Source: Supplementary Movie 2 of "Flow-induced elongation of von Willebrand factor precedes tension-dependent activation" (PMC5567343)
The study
The authors image single molecules of von Willebrand factor (VWF), a very long chain-like blood protein involved in clotting, in a microfluidic channel, and test how flow affects its shape and its binding to the platelet receptor GPIbα.

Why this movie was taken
It is part of the description of how VWF alone responds when flow is switched. There are no cells. Purified recombinant human VWF carries biotin and Alexa Fluor 488 and is tethered to the streptavidin-bearing wall of the channel; each bright object is fluorescent VWF, seen by TIRF microscopy (single channel, shown in grey). Flow is switched between 1280 dyn/cm² wall shear stress and zero, in forward and backward directions. The buffer contains 150 mM NaCl and 60% w/w sucrose, which raises viscosity 58-fold to slow events into a measurable range. One panel; the printed labels give the wall shear stress and the time. Images at 20 frames per second, 0 to 2.75 s. Scale bar 5 µm.

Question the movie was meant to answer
What, if anything, happens to the shape and length of individual tethered VWF molecules when flow is started, stopped or reversed, how fast, and does it differ between molecules?

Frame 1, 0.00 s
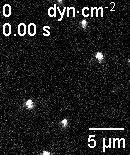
With no flow, each tethered VWF molecule rests as a compact, loosely folded chain, seen here as separate spots roughly 1 µm across at 0 dyn/cm². VWF is a concatemer: identical subunits paired into dimers, then joined end to end by disulfide bonds into chains whose lengths vary widely. Each subunit carries an A1 domain, the site that binds platelet GPIbα. From other work, a relaxed chain is coiled by thermal motion and probably by weak contacts between its own domains, and binds platelets poorly. At a wound, fast flow drags on the chain, pulls it open and puts tension along it, which favours platelet capture.

Here biotin–streptavidin bonds hold the molecules to the wall, so flow should pull against the anchor, with tension highest near it. The experiment switches drag on, off and into reverse to test whether the chains extend and recoil; the sucrose slows those motions enough to time them.

The molecules already differ: some are larger and brighter, perhaps because they contain more subunits, though labelling or height above the wall in the TIRF field could contribute. Several have slightly uneven outlines, consistent with a loose coil, but none is drawn into a thread.

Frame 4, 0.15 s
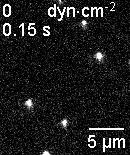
The VWF molecules stay coiled and anchored through this interval: with wall shear stress still at 0 dyn/cm², no drag pulls on the chains, and none lengthens or shifts from its place over 0.15 s. Their outlines change slightly from frame to frame, but without a shared direction or lasting trend. Thermal rearrangement of loose chain segments probably contributes, although 60% sucrose should slow such motion, and at this signal level camera noise alone could produce similar flicker.

This steadiness gives the resting baseline. The tethers hold, and the chains do not spontaneously open into threads in this time, so a later extension that is aligned between molecules and begins with flow could be attributed to drag. The baseline does not reveal how many subunits each compact molecule contains, or how far it could stretch.

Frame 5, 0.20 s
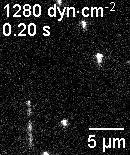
Flow drag has pulled one VWF molecule open: as wall shear stress switches from 0 to 1280 dyn/cm², its compact coil becomes a thread about 6.5 µm long within one 50 ms frame step. The thread starts at the coil's former position and runs straight to one side, so the anchor holds while drag carries the free chain downstream. Each part of it looks dimmer because the same dyes are spread along the chain. Brighter stretches and a gap, deepest about 2.3 µm from the anchor, suggest uneven unfolding, although patchy labelling or segments lifted in the TIRF field could look similar.

The neighbours respond in the same direction but much less. One that was about as bright at rest grows only a short tail, to under 2 µm; another elongates slightly, and a molecule at the upstream edge reaches farther into view, while a third neighbour stays compact. Resting brightness therefore does not predict extension here. Extra wall attachments probably restrain some chains, while shorter length or slower uncoiling could explain others; later frames under flow can test the last possibility.

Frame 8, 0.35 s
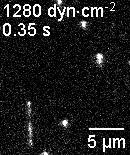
The opened VWF molecule has reached a steady extension: with shear stress held at 1280 dyn/cm², its thread stays near 6.5 µm and keeps its upstream end in place. Nearly all the stretching therefore took place by the first frame under flow. Drag is now probably balanced by the chain's elastic resistance and the pull of its anchor, although length alone cannot show whether the chain is near its full contour length.

The weak stretch partway along the thread stays about 2.3 µm from the anchor, so it probably belongs to the chain, as sparse dye or a more extended segment, rather than a passing fluctuation. The downstream part is generally brighter, which fits less stretching where tension falls toward the free end, as simulations of grafted chains find (PMC6403890), but uneven labelling could do the same.

The similarly bright neighbour keeps its short tail. The upper one also holds its weak response, with its centre shifted downstream by about 0.1 µm in every frame under flow, so it is restrained rather than inert. The compact one does not open. Slow uncoiling now looks less likely over this interval; short free chain length or extra wall attachments remain possible.

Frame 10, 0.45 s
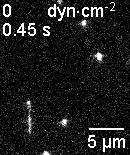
The opened VWF molecule has begun to recoil: it is still about 6.5 µm long at 0.40 s under flow, but shortens to roughly 4.6 µm in the first frame at 0 dyn/cm². The free end retreats toward the fixed anchor while the chain stays straight. With drag gone, the chain's elasticity, largely the thermal tendency of its flexible segments to coil, probably pulls it in, perhaps aided by domain contacts. The viscous buffer resists this, so recoil remains unfinished where extension looked complete within one frame, although the exact switching moment within the exposure is unknown. The weak stretch is still distinct but has moved from about 2.3 to 1.4 µm from the anchor and narrowed. The anchored part is therefore already shortening along with the outer part, as expected if slack appears along much of the chain once drag stops.

The similarly bright neighbour has already lost its short tail, as expected if less chain was free to move. Its upper neighbour likewise shifts back upstream, ending its weak flow response.

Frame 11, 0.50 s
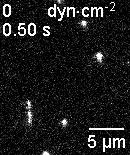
The opened VWF molecule keeps recoiling with no flow, shortening from about 4.6 to 3.6 µm in this 50 ms. It lost nearly twice as much in the previous step, so recoil is probably slowing. That fits a chain whose elastic pull is strongest when highly stretched and weakens as segments regain slack, while the viscous buffer still resists.

The shortening is shared along the chain. The anchored end stays put, but the weak stretch moves in from about 1.4 to 1.0 µm from it, while the bright outer part beyond also draws in and gains signal as dyes gather. Anchored and outer parts shorten at least roughly in proportion to the whole, which suggests that tension falls along much of the chain together rather than being released from the free end alone. One chain with uneven dye gives only coarse landmarks, so a modest lead by either end would be missed.

The short-tailed and compact neighbours show only flicker, so they have essentially finished relaxing, while the long chain needs more time.

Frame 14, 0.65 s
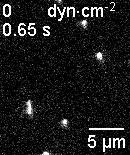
The opened VWF molecule keeps recoiling at 0 dyn/cm², and its relaxation is clearly slowing: it shortens from about 3.6 to 2.8, 2.4 and then a little over 2 µm in successive 50 ms steps. The decelerating approach fits an elastic chain whose pull weakens as its segments regain slack. Even so, more than 0.2 s after flow stopped, it is still about twice its resting size.

The anchored part continues to shorten with the rest. The weak stretch moves from about 1.0 to 0.6 µm from the anchor and then nearly fills in, so segments there regain slack while the free end is still drawing inward. Its disappearance suggests a more extended segment rather than only sparse dye, although a short gap could also blur out at this resolution. The free-end portion is broader and brighter than the anchored one, so its segments are probably spreading sideways sooner, away from the point that fixes the chain, or simply carry more dye.

The less responsive neighbours show only flicker, so they remain relaxed.

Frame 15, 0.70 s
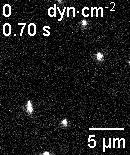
The long VWF molecule is in the slow last part of its recoil. With no flow, it draws in from a little over 2 µm to about 1.8–1.9 µm in this 50 ms. That step is close to the frame-to-frame flicker, but it continues the earlier trend. The chain now has so much slack that its elastic pull is probably weak, so viscous resistance allows only small gains per frame.

The molecule is also becoming more evenly bright as its segments gather. It still tapers toward the anchor and keeps its long axis along the former flow direction, so about 0.25 s after flow stopped, it retains a trace of its stretched state. The taper probably arises because the tether holds segments near it to a narrow line while those farther out can spread sideways, though an uneven share of dye could look the same.

The neighbours stay compact with only flicker, and every tether in view holds.

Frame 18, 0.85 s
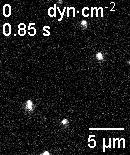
The long VWF molecule has nearly finished recoiling, about 0.4 s after flow stopped. At 0 dyn/cm² it shortens from about 1.9 to 1.5 µm over 0.15 s, but not steadily: it measures roughly 1.7–1.9 µm at 0.75 and 0.80 s, so single steps are within the flicker and only the overall drift inward is credible. A nearly slack chain has little elastic pull left, and thermal motion of its segments probably now rivals that pull.

The clearer change is where the chain sits. Its centre moves about 0.25 µm toward the anchor over these frames, without reversing, as the downstream side draws in and the anchored side stays put. The taper toward the anchor is not seen at 0.85 s, but one noisy frame cannot show that it has gone for good. The molecule remains slightly elongated, with a dim fringe on the former downstream side, so relaxation is probably not quite complete.

The neighbours stay compact and in place.

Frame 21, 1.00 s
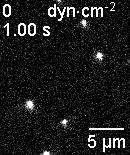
The long VWF molecule has returned to a compact coil near its anchor, about 0.55–0.6 s after flow stopped. At 0 dyn/cm² it goes from about 1.5 µm and slightly elongated to a nearly round spot of 1.2–1.3 µm, close to its resting size. The change is not smooth, as the narrow side toward the anchor shows again at 0.90 s, and the coil's centre still lies about 0.15 µm downstream of where it rested before flow. The last few segments may therefore still be settling, since thermal motion keeps reshaping a slack coil.

Stretching was largely reversible, with no sign of chain breakage or tether loss. Opening took no more than one 50 ms frame step, but recoil took roughly ten times longer, because drag was strong while the elastic pull faded. The lengths fall with a time constant near 0.15 s; if recoil scales with viscosity, the whole return would last only about 10 ms without sucrose.

The neighbours show only flicker.

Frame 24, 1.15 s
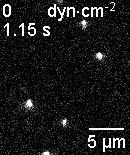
The long VWF molecule stays coiled at its anchor and makes the last small step of its recoil. With shear stress still at 0 dyn/cm², it remains a spot about 1.2–1.4 µm across for another 0.15 s. Its outline narrows and broadens between frames, while its centre draws in by about 0.15 µm and by 1.15 s is back at its position before flow. That is small, but several times the usual flicker of the centre, so slow relaxation of the slack coil probably contributes as well as thermal rearrangement and camera noise.

The compact shape at 1.00 s was therefore not one lucky frame. About 0.7 s after flow stopped, the chain keeps no visible elongation along the former flow direction, so its earlier stretching appears to be elastic at this resolution; small domain changes could not be seen.

The neighbours also stay compact and tethered. All the molecules are thus near their starting state, a fair baseline for testing the next flow pulse.

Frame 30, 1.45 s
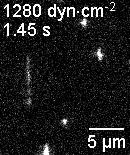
Reversed flow pulls the same long VWF molecule open again: after staying coiled through 1.40 s, it becomes a straight thread of about 6.5 µm in the first 50 ms frame at 1280 dyn/cm². The thread runs to the opposite side of the anchor from the first pulse, and the neighbours lean that way too, so drag has reversed. The near end stays at the coil's former place, consistent with the anchor holding while the chain swings round it.

Length and speed closely match the first opening, so one stretch and recoil left no obvious lasting stiffness or damage. A weak stretch lies again about 2.3 µm from the anchor, with a lesser dip nearer in, which favours a persistent chain feature. The thread as a whole is about a third dimmer than in the first pulse; the compact neighbour has faded by a similar share, so gradual dye bleaching probably accounts for most of this.

The differences between molecules also persist. The bright upper molecule reaches only about 1.8 µm, the partly visible one at the edge grows a tail of about 1 µm, and the compact one stays closed, leaning by less than 0.1 µm. Repetition makes chance unlikely and favours fixed differences in free chain length or wall attachment.

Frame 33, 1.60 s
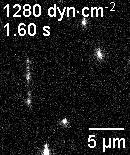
The long VWF molecule holds a steady extension under reversed flow: its thread stays straight at about 6.5–7 µm through 0.15 s at 1280 dyn/cm², and its tip varies by no more than about 0.4 µm, without continued lengthening. As in the first pulse, opening was essentially complete in the first flow frame, so drag and chain tension are probably again in balance.

The weak stretch persists, deepest about 2.3 µm from the anchor, the same distance as when the chain was pulled the other way. It therefore travels with the chain rather than marking a place on the wall. It separates a bright spot at the anchor and a fainter stretch beside it from a brighter outer segment. Since tension should be highest near the anchor, that spot suggests some segments there are not fully drawn out, perhaps held by extra wall bonds; dense labelling or closeness to the wall could also explain it.

The bright upper molecule stays only slightly elongated, the edge molecule keeps its short tail, and the compact one remains closed, so sustained drag does not open them over this interval.

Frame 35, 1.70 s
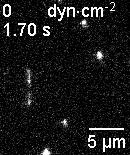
The long VWF molecule has begun its second recoil: its thread holds at about 6.5–7 µm under flow at 1.65 s, then shortens to about 5.2 µm in the first frame at 0 dyn/cm². The free end draws back toward the fixed anchor from the reversed direction, so elastic retraction does not depend on which way the chain was pulled. The first recoil had reached about 4.6 µm at this stage; the difference may only reflect when flow stopped within the exposure.

More than half of the shortening occurs in the outer segment, so the free end may lead slightly in this first step. The bright knot beyond the weak stretch also moves about 0.5 µm inward and that stretch narrows, so tension is probably already falling closer to the anchor.

The bright upper molecule has mostly rounded up within the same frame, again faster than the long chain. The edge molecule has drawn in more than half of its tail but still reaches about 0.4 µm beyond its resting outline. The compact one shows only flicker.

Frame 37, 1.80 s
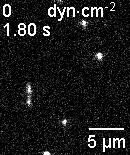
The long VWF molecule continues its second recoil at 0 dyn/cm², shortening from about 5.2 to 4.2 and then 3.4 µm in successive 50 ms steps while its anchored end stays put. It runs about one frame behind the first recoil, so the two time courses look alike once a slightly later flow stop is allowed for, as expected if the same chain elasticity works against the same viscous drag.

As in the first recoil, the whole chain shortens rather than its free end alone. The weak stretch moves from about 2.1 to 1 µm from the anchor and becomes a shallow dip, bringing the outer and anchored parts together, while the outer segment becomes shorter and brighter. Tension therefore probably falls along much of the chain at once, although noise blurs these landmarks.

The edge molecule draws in the last 0.4 µm or so of its tail and is back at its resting outline by 1.80 s. The other neighbours show only flicker.

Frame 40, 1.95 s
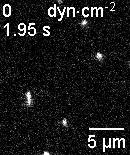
The long VWF molecule passes into the slower part of its second recoil. With no flow, it shortens from about 3.4 to 2.9, 2.4 and then 2.1 µm in successive 50 ms steps, against losses of 0.8–1.6 µm per step earlier. Allowing for the one-frame delay, these lengths closely match the first recoil. The same chain therefore relaxes reproducibly from either direction, as expected if its own elasticity and the buffer's viscosity set the pace.

The weak stretch survives as a shallow dip at 1.85 s and is almost gone by 1.90 s, so segments there have probably drawn together, or the remaining gap is too short to resolve. The anchored end stays put, and the free end is not clearly broader than the rest, unlike in the first recoil, so its earlier sideways spread was not a fixed feature of relaxation. The molecule remains an elongated rod, about twice its resting size.

The neighbours show only flicker and stay tethered.

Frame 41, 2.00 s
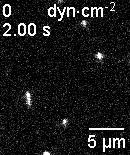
The long VWF molecule makes no measurable progress in its second recoil during this 50 ms: at 0 dyn/cm² it remains a narrow rod about 2.1 µm long, with both ends within the flicker of their previous positions. At the same stage the first recoil advanced only about 0.2–0.3 µm per frame, a step that noise or thermal motion could hide, so one still frame does not show that the chain has stuck. It fits the slow late phase, when a slackening chain pulls only weakly against the viscous buffer.

The rod leans slightly off the former flow axis and its outline is a little uneven. Its segments may be starting to wander sideways as tension fades, but camera noise could produce the same small change. It still keeps the direction of the earlier pull, about 0.3 s after flow stopped.

The neighbours stay compact and tethered, with only flicker.

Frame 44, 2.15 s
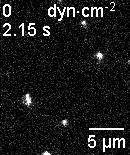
The long VWF molecule resumes its second recoil, so the still frame at 2.00 s was a pause within the flicker rather than a stuck chain. At 0 dyn/cm² it shortens from about 2.1 to 1.7 µm by 2.10 s, then barely changes to 2.15 s, about 0.45 s after flow stopped. It is slightly longer than at the matching stage of the first recoil, but the difference is within the noise.

The molecule also becomes stouter and brighter as its segments gather and coil sideways. Most of the shortening comes from the probable free end, which is still narrow, while the broad part lies nearer the anchor. In the first recoil the taper pointed toward the anchor, so coiling does not seem to follow a fixed order from the free end; thermal motion and the chain's uneven build probably both shape it.

The neighbours stay compact and tethered, with only flicker.

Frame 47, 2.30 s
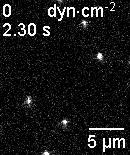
The long VWF molecule nears the end of its second recoil, about 0.6 s after flow stopped. At 0 dyn/cm² it shortens from about 1.7 to 1.3–1.4 µm by 2.25 s, then shows no further shortening at 2.30 s. Most of the change comes from the narrow, probable free end drawing in by about 0.3 µm, as expected if the last aligned segments are coiling back toward the anchor. The chain remains slightly elongated along the former flow axis, and its centre lies about 0.4 µm toward the second pull from where it rested at first, so relaxation is probably not complete.

The molecule also looks dimmer at 2.30 s, but by little more than its brightness already varies between frames at rest. This may be only noise; a slack coil lifting briefly away from the wall, where TIRF excites it less, would look the same.

The neighbours stay compact and tethered, with only flicker.

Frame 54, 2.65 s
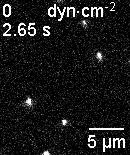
The long VWF molecule has settled back into a compact coil at its anchor, completing most of its second recoil. At 0 dyn/cm² it rounds up from about 1.3–1.4 µm and slightly elongated to roughly 1.2–1.3 µm. Its outline shows only flicker, but its centre creeps about 0.15 µm farther back toward its first resting place over this 0.35 s and levels off near the end. The slack coil therefore probably relaxes slowly after its length looks settled. Almost 1 s after flow stopped, it keeps no clear elongation along the flow axis, so extension in either direction was reversible at this resolution.

The coil recovers the brightness it lost in the single frame at 2.30 s, so that dip was not lasting. Beneath this flicker, the long molecule and its neighbours have slowly faded by about 30% since the start, probably through dye bleaching.

The neighbours stay compact and tethered. All the chains have therefore survived two opposite pulls without visible breakage or detachment, and the differences between them remain a matter of how far each opens under drag.

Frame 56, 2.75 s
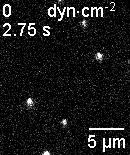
The long VWF molecule stays coiled at its anchor as the movie ends, about 1.05 s after the second flow pulse stopped. At 0 dyn/cm² it remains a spot of roughly 1.2–1.3 µm whose outline varies only within the flicker and whose centre now holds still. That centre still lies about 0.25 µm toward the second pull from where it rested at the start, while the neighbours are back within 0.1 µm. The length has thus recovered, but the coil may have settled on the other side of its tether. The neighbours stay compact and tethered.

Across both pulses, this chain opened within one 50 ms frame, held 6.5–7 µm, and recoiled over about 0.6 s from either direction. That fits a flexible chain stretched by drag and drawn back by its own elasticity against a viscous buffer. Each neighbour kept its own limited response, so the differences are probably fixed by free chain length or wall attachment, which this movie cannot separate. It also cannot show whether stretching made the A1 domains ready to bind GPIbα; that needs a binding measurement.

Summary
VWF is a flexible chain of disulfide-linked subunits. At rest, thermal motion and probably weak domain contacts keep it coiled. Flow drags on a tethered chain and stretches it against its anchor; when drag stops, elasticity draws it back through the viscous buffer.

The molecules rested as compact coils about 1 µm across until 0.15 s. At 0.20 s, under 1280 dyn/cm², one opened within a 50 ms frame into a thread of about 6.5 µm and held that length until 0.40 s. It recoiled from 0.45 s, quickly and then more slowly, and was compact by about 1.00–1.15 s. Its anchored and outer parts shortened together. At 1.45 s it opened again, toward the opposite side of its anchor, and held 6.5–7 µm until 1.65 s. Its second recoil, from 1.70 s, followed a similar course, and it stayed coiled to 2.75 s. Most of its neighbours leaned or grew short tails with each flow direction, and no chain visibly broke or detached.

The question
Flow stretches a tethered VWF molecule into a thread, stopping flow lets it coil again, and opposite flow stretches it the other way. In the long molecule, opening takes at most one frame (0.20 and 1.45 s), while recoil takes about 0.6 s (0.45–1.00 and 1.70–2.30 s). Its length falls with a time constant near 0.15 s in both directions, which would be about 3 ms without sucrose if it scales with viscosity. Molecules differ: one extends several-fold, others grow short tails or shift by 0.1–0.3 µm, and one stays closed in both pulses.

The movie answers clearly for shape and reversibility, but only partly for speed and variation. Opening is too fast to resolve, few molecules are visible, only one stretches far, and each reversal follows a rest.

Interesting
First, a weak stretch lies about 2.3 µm from the anchor in both pulses, on opposite sides, and moves inward and closes during recoil. It belongs to the chain and could be a more extensible segment, or sparse labelling. I am confident it recurs, but unsure of its cause. Uniform labelling of the subunits and a range of shear stresses would test whether the gap grows with tension.

Second, resting brightness does not predict extension here: a similarly bright neighbour reaches under 2 µm. In the same paper's elongation movie, by contrast, the brightest molecule stretches farthest, so a larger chain may usually extend more unless it is held. Extra wall bonds could hold a long chain closed, which matters because only free segments would feel the full pull. The mismatch is clear, the cause a guess. Lower biotin density, or a single end tether, should release such chains.

Third, the long molecule's final coil sits about 0.25–0.3 µm toward the second pull compared with its rest before either pulse or at 1.15 s. This is several times the flicker, and neighbours hold their places, so drift does not explain it. It crept back slowly until about 2.6 s and then stopped short. Some segments may have changed wall contacts, or the slack coil may relax very slowly, but one molecule and one reversal give only moderate confidence. Averaging many repeated pulses with longer rests would test it.

